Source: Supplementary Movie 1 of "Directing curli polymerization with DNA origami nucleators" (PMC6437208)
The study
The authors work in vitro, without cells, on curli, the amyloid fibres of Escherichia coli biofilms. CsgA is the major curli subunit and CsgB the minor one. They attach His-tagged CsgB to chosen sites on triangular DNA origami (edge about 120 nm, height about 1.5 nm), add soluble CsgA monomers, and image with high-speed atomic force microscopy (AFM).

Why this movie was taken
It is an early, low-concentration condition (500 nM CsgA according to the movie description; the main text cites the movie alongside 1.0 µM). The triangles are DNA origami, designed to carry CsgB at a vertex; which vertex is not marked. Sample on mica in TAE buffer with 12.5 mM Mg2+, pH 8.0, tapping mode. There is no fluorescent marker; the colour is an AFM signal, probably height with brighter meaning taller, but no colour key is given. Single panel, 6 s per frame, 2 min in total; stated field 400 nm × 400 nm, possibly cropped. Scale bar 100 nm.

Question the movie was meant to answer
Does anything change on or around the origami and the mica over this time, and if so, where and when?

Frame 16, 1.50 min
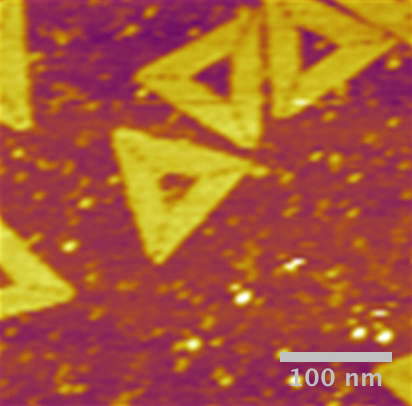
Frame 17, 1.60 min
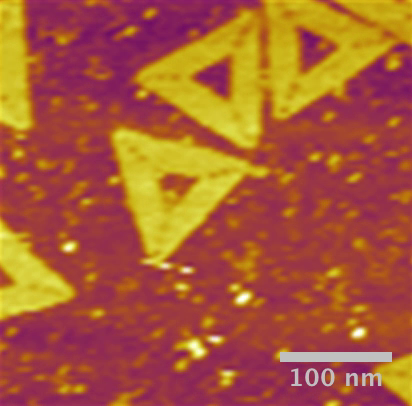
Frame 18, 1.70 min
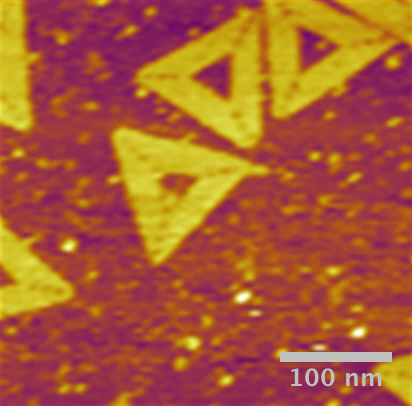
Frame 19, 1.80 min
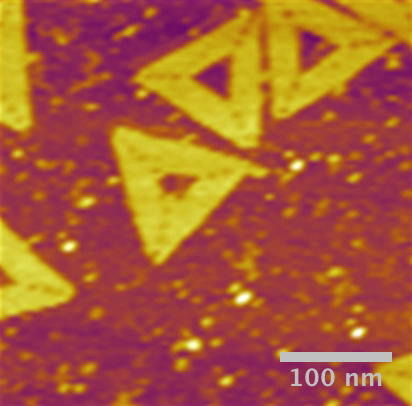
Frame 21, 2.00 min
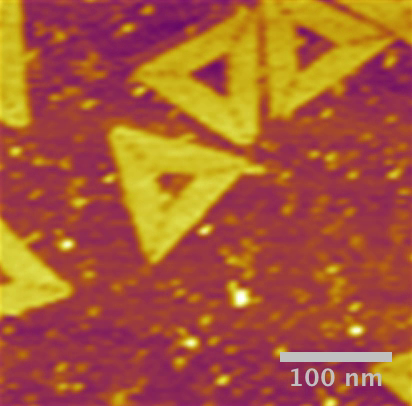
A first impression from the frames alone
A body joins one origami vertex in a single step, stays for at least 0.6 min and does not lengthen. Seen: the vertex ends in bare DNA with a faint low tail through 1.30 min. At 1.40 min it carries a DNA-high projection about 13 nm long, which remains in every later frame with its tip nearly fixed while other landings leave within 6 s. Inference: this could be CsgA, or a small oligomer, captured by a flexible CsgB tether and paused before elongation. A loose helix end settling flat or chance adsorption also fits. The designed vertex is unmarked.

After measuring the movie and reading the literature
A DNA-high stub appears on one origami corner
Between two 6-second scans a small stub, about as tall as the DNA and half as tall as the protein clusters the paper describes, appears on one corner of one DNA triangle and stays until the film ends; whether it is the DNA tether lying down, a chance particle or a captured protein cannot be told from this film.

The tests that would identify this body, a marked vertex and movies without CsgA or CsgB, do not exist. What follows is one event, at one of ten measured vertices, in one movie.

The event is real. The right vertex of the central triangle ends in DNA through frame 14. In frame 15 (1.40 min) it carries a stub that stays to the end. After registration its tip moves out by 11.7 nm in one 6-s step and then by less than 1 nm over 0.6 min. Drift then is about 1 px and other outlines hold. It is the largest of seven lasting gains in the field.

It is not an oligomer by the paper's own measure. The paper cites this movie for aggregates about 3.1 nm high at the vertex and measures oligomers at twice the height of origami. The stub is 1.01-1.18 times the origami, while tall dots reach at least 2.0. The scale is uncalibrated but its order is secure.

The design offers an ordinary source. The strand table lists complementary extensions of about 27 bases, roughly 9 nm of helix with CsgB beyond, close to the observed length (inference). A tether that lay flat is my leading explanation, at only about 35%.

Three checks count against reading more into it. DNA height is not special: 4 of 61 stable mica particles, and one other lasting landing, share it. Position is weak evidence: with seven lasting gains, the chance that at least one falls within 13 nm of a vertex is about 0.24. The faint tail and the partial rise in frame 11, which look like a mobile tether or a failed visit, are matched by another vertex and by 16 of 521 mica boxes (all). In addition, a DNA-high spur on the edge of the same triangle vanished at frame 12, and control origami carries a vertex particle in 14% of cases. Chance adsorption is therefore close behind, at about 30%, and capture of CsgA by CsgB at about 22%.

The absence of growth says little: the film ends 0.6 min later, and even at 2 uM departure-mode pauses have a peak of 0.26 min and a width of 0.34 min. Movies 2-5, sampled by eye, show taller fibrils and no such stub, without being a fair test.

The paper does not describe this step in what I read. Stepwise occupancy of origami sites under fast AFM is already known for streptavidin. Seen: a single, lasting, DNA-high step. Untested: what it is and why it came there.

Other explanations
1. Chance adsorption, or material dropped by the tip, beside a vertex, about 30%. For: 7 lasting gains in the field, P about 0.24 that at least one falls within 13 nm of a vertex; one other lasting gain is also DNA-high (0.95); a DNA-high spur left mid-edge of this triangle; it starts as bright landings and streaks increase; control CA-origami has a vertex particle in 14.3%. Against: it is the largest gain, joins the vertex exactly, and its own image is not streaked.
2. CsgA monomer or sub-oligomer captured by tethered CsgB, about 22%. For: plausible place; soluble CsgA present; onset with landings. Against: half the height of the paper's oligomers; unmarked vertex; place explicable by chance; no growth, though 0.6 min at 500 nM is uninformative.
3. Loose scaffold or staple end rearranging, about 10%. For: DNA height; edge spur also changes. Against: corner signal unchanged, about 43,000 before and 42,500 after, so no visible DNA loss feeds it.
4. Drift, tip change, display or splice, <3%: excluded by registration and stable outlines. One neighbouring vertex, the nearest, shows a small 14-unit change at frame 15 against 36.7 here.

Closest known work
PMC6437208 (opened; source): oligomers at CB-origami vertices, stop-and-go fibrils; same sample, but oligomers twice DNA height and no single arrival shown in what I read.
PMC7496922 (opened in passages), the nearest for the event: HS-AFM of Rothemund triangles following single streptavidin-biotin loss and rebinding, with tip-induced loss; same stepwise site occupancy, but marked sites and a different protein.
PMC11475364 (opened in passages): fast AFM of streptavidin on flexible dT7 linkers of rectangular origami, on/off dwell times.
PMC7305102, PMC4759581 (abstracts only): proteins captured on origami.
Sleutel et al. (CsgA HS-AFM without CsgB, cited by the source): not found, not opened.
Left as new: one unlabelled single-step event at one curli-origami vertex.

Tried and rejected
Drift or scanner distortion: too small. Tip change: outlines stable. Gradual lengthening: negligible. DNA drawn from the corner: signal unchanged. Transfer from the dot beyond the tail: noisy, 7,400-11,600 before and 7,000-11,900 after. Oligomer as the paper defines it: wrong height ratio. My earlier use of the frame-11 rise and the low tail as signs of a mobile tether or a failed visit: withdrawn, since 16 of 521 mica boxes and another vertex match them. DNA height as a mark of DNA: weakened, 4 of 61 mica particles share it. Vertex location as a mark of specificity: weakened, P about 0.24 by chance.

